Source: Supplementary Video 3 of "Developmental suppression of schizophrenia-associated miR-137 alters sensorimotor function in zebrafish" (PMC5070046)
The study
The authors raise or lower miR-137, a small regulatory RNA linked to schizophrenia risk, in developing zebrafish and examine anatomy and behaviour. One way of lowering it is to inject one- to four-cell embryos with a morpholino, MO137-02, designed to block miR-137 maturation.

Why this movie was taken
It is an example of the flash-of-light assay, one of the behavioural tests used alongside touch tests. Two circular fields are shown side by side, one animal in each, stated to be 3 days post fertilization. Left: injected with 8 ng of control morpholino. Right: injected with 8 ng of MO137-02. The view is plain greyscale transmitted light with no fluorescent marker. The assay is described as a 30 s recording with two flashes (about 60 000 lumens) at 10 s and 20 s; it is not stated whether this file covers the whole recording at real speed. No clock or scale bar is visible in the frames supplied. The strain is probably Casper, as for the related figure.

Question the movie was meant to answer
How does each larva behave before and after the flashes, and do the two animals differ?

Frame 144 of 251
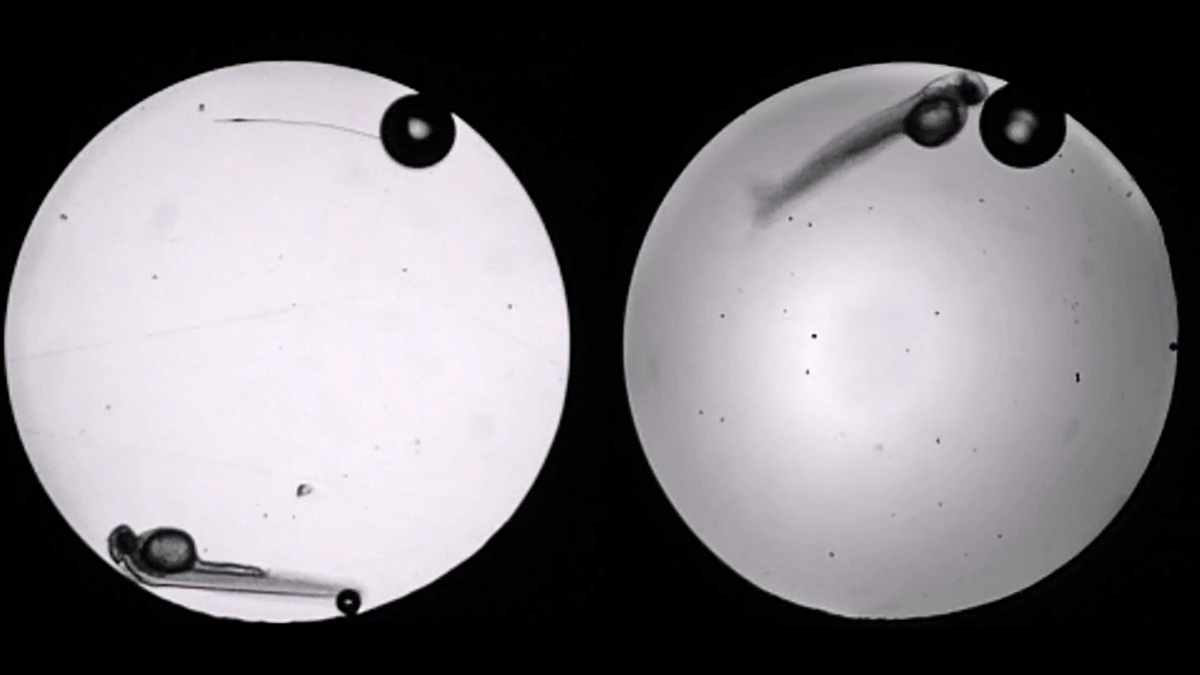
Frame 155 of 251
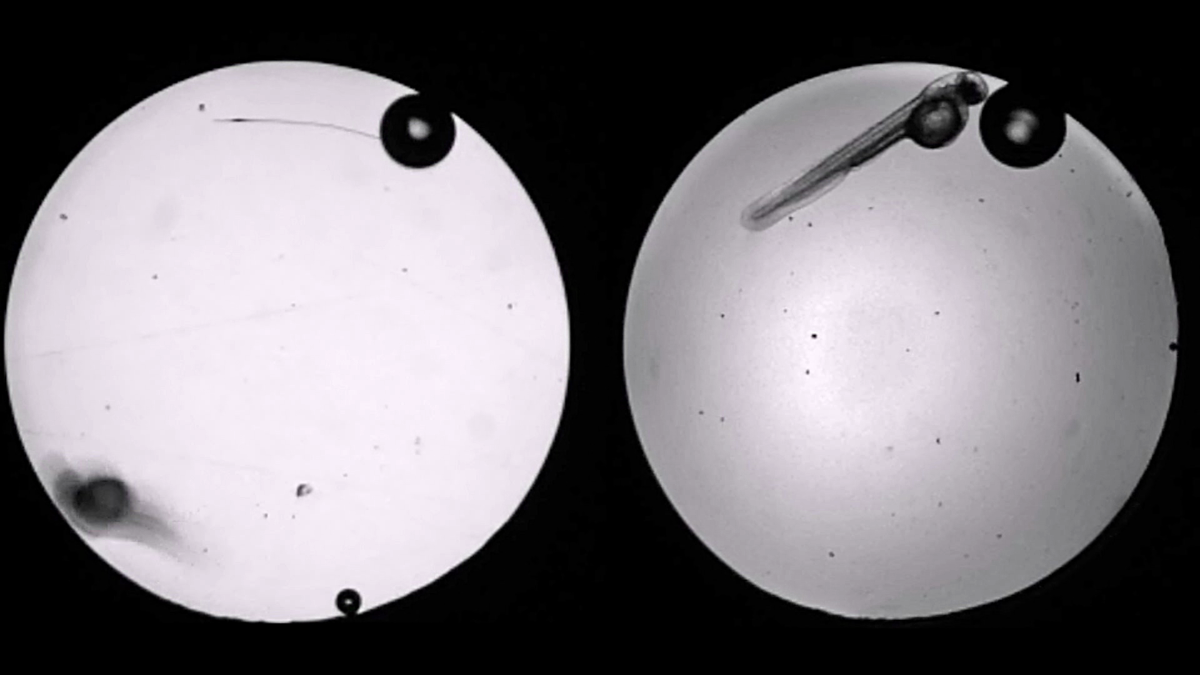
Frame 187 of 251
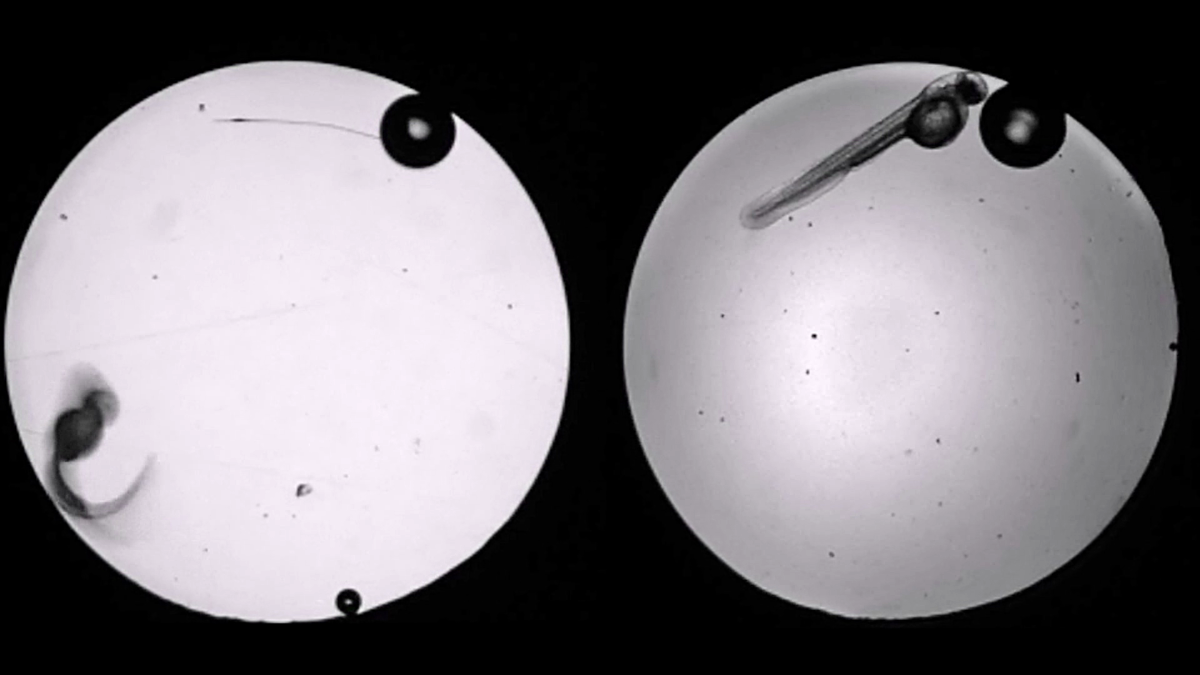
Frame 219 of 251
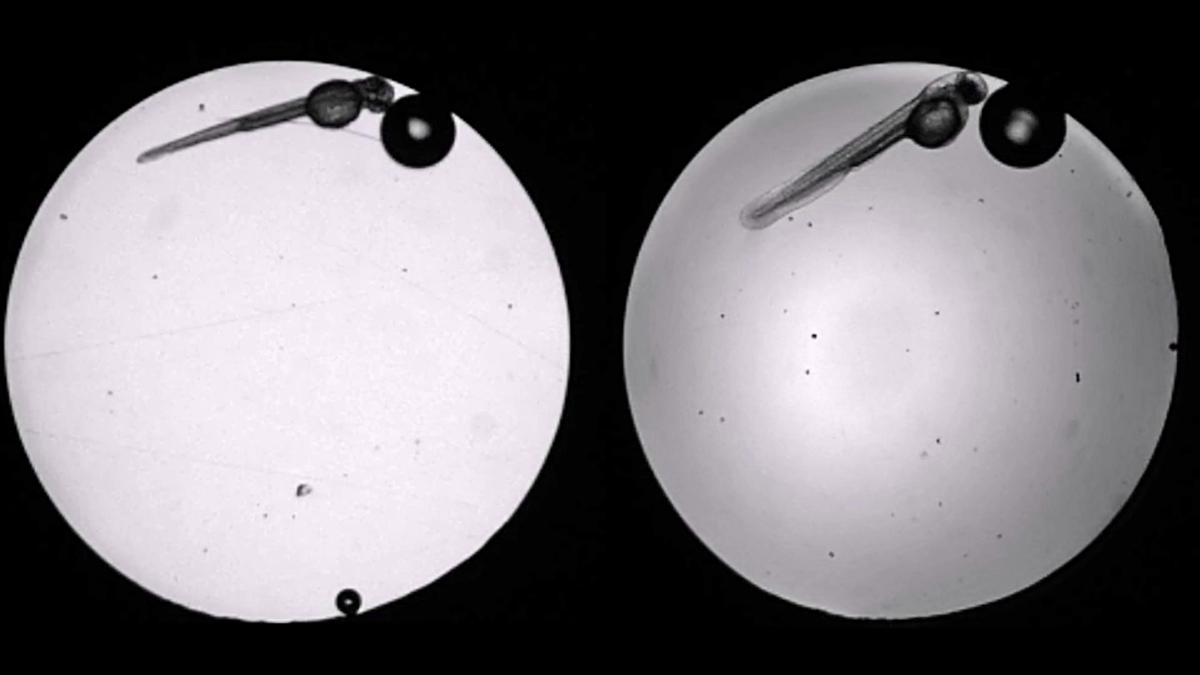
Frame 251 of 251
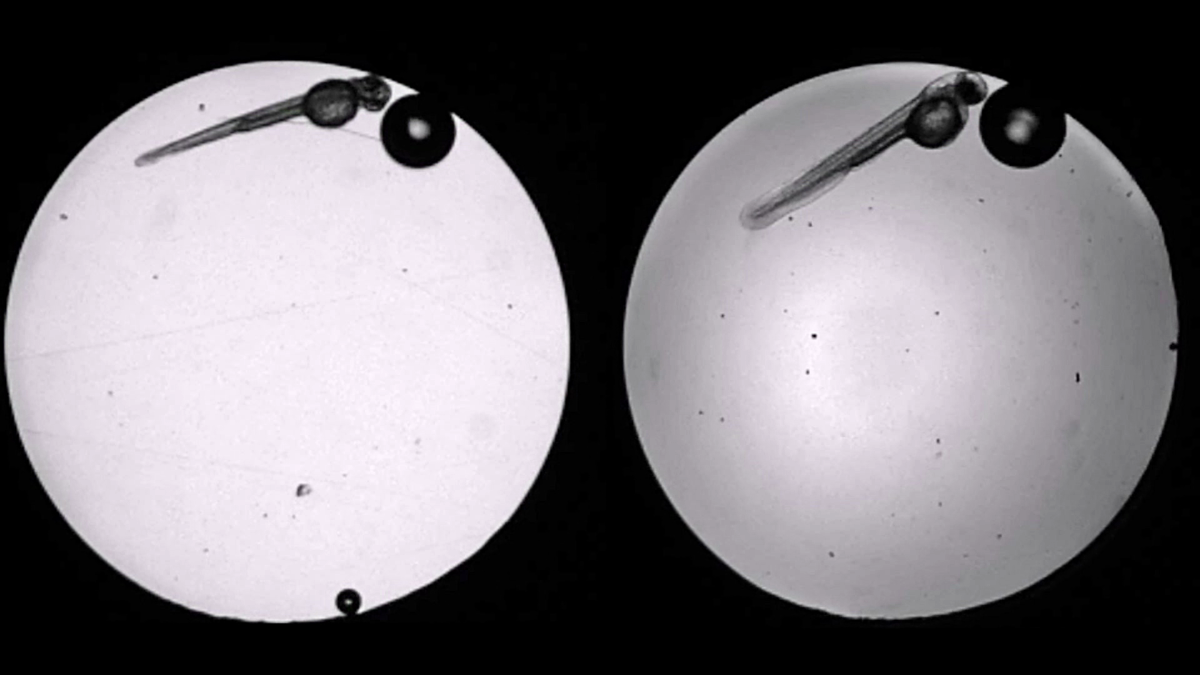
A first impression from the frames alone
Both fish fall into their longest rest after their heads reach the wedge between wall and bubble. Seen: the morphant travels along the wall to the large bubble and stops by frame 146. The control reaches the matching place in its own dish, slows by frame 208 and is still from 212. Neither moves again before the file ends. Earlier, contact with the wall alone did not stop either fish: the morphant kept beating with its head at the wall for tens of frames. Established: head contact can stop swimming in frog tadpoles through inhibitory hindbrain pathways. Inference: contact on two sides of the head, or being trapped, may end swimming, so the morphant's long rest may come from dish geometry and not from fatigue, refractoriness or miR-137 loss.

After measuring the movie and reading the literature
Two fish end up still beside a bubble
In one movie of two young zebrafish startled by a light flash, both stopped within about five frames of touching an air bubble at the dish wall, but both had also sat still at the plain wall before the flash and one stopped there again later, so whether the gap itself ends swimming is untested.

After one light flash at frames 59-61, both larvae swim, the miR-137 morphant from about frame 74 and the control from 92. Each ends with its head in the gap between the dish wall and a large air bubble, and neither swims again before the file ends.

What cannot be tested comes first. There is one wedge contact per fish, no bubble-free dish, and no manipulation of head sensation. The other two movies show neither wall nor bubble, so cause is open.

The timing is real: 2 of 2 bubble contacts were followed by a stop. The morphant touches at 144 and is still by 147; the control touches at 207 and is still by 212. Close-ups show each head between wall and bubble, and the tails are still afterwards. The panels move independently, so this is not a frozen video.

Several measurements weaken the reader's reading. The control's longest rest was at the plain wall, 91 frames before it swam, against 40 in the wedge. Three of the five stops after swimming began were also at the plain wall, all in the control, and two of those faded as gradually as its wedge stop. Since the control stopped often, about a quarter of its moving frames fall within five frames of a stop, so its timing is weak evidence; the morphant's is stronger, at 4%. The morphant's motion, however, dropped before it reached the bubble, and the control stayed still when a small gap reopened. Only the morphant fits the claim of swimming on against the wall, with its nose there in frames viewed from 85 to 107.

The safest account is geometric. In a dish about two body lengths across, larvae slide along the wall until something blocks them, and a flash-driven bout ends there. A stop signal from the head is possible. Frog tadpoles stop shortly after hitting a dish wall and stay subdued, and head pressure acts through inhibitory hindbrain neurons. I found no zebrafish report, but searched only titles and abstracts.

The source paper scores whether fish respond, shows that in Figure 4b, and does not discuss rest or geometry in what I read. The practical caution is modest: this one morphant's final stillness should not be read as an effect of miR-137 loss, since the one control also stopped in the matching place. Many larvae in bubble-free dishes, and with an artificial wedge, would decide it.

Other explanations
These overlap with the account above and are not a partition.
1. Normal end of a light-evoked bout, wedge incidental (about 0.5). For: plain-wall stops, pre-flash rests, bouts separated by rests, morphant slowing from 140, open-field rests in the other movies; zebrafish reported not to swim spontaneously until about 4 dpf (abstract of PMC4849578, a check, not opened). Against: close timing in both animals, about 1% by a post hoc chance count.
2. Head-contact stop reflex as in frog tadpoles (about 0.2). For: known vertebrate reflex with a lag of several bumps. Against: the morphant kept beating with its nose at the wall; no nerve recording or ablation.
3. Mechanical trapping with hidden tail beats (about 0.05). Against: tails sharp and still after 147 and 212.
4. miR-137 loss or a refractory state sets the long morphant rest (about 0.15). Cannot be tested: one animal each, both rests cut by the file end. That the control also stops in its wedge shows the stop is not unique to the morphant, but does not exclude an effect on rest length.
5. Frozen or spliced video (about 0.02). Against: the left fish moves at 149-211 while the right is still.

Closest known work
Nearest, PMC5409982 (opened): Xenopus tadpoles hitting a Petri dish wall swim on for 0.33 s with about 5 bumps (6 tadpoles, 18 trials), then stop and stay subdued for many seconds. Same: stop soon after head contact, then long quiet. Differs: frog, wall alone suffices, mechanism recorded; the words fish or zebrafish do not occur.
PMC8699619 (opened): tadpole swimming stops when the head bumps a solid support, through trigeminal and inhibitory hindbrain neurons, and also stops spontaneously. It cites Perrins et al. 2002 (PMC6757637), which could not be opened.
PMC10902501 (opened): zebrafish larval behaviour depends on dish size; wall hits may interrupt a bend. Same: small-dish confound. Differs: no bubble or bout-ending analysis in the passages read.
Left as new: only the idea of a two-sided contact stop in zebrafish larvae, from one event per fish. No such zebrafish report in checks (titles and abstract openings only).

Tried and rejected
Frozen or spliced panel: rejected. Hidden tail beats while wedged: rejected. 'Wall contact never stops swimming': rejected for the control, kept for the morphant. 'Longest rest': rejected for the control over the whole movie. Comparing final rest lengths between fish: rejected, both cut off. Yolk and tail-tip tracking was too coarse; outline distances were used. These do not separate head from body, nor near from touching, so head position was checked by eye.

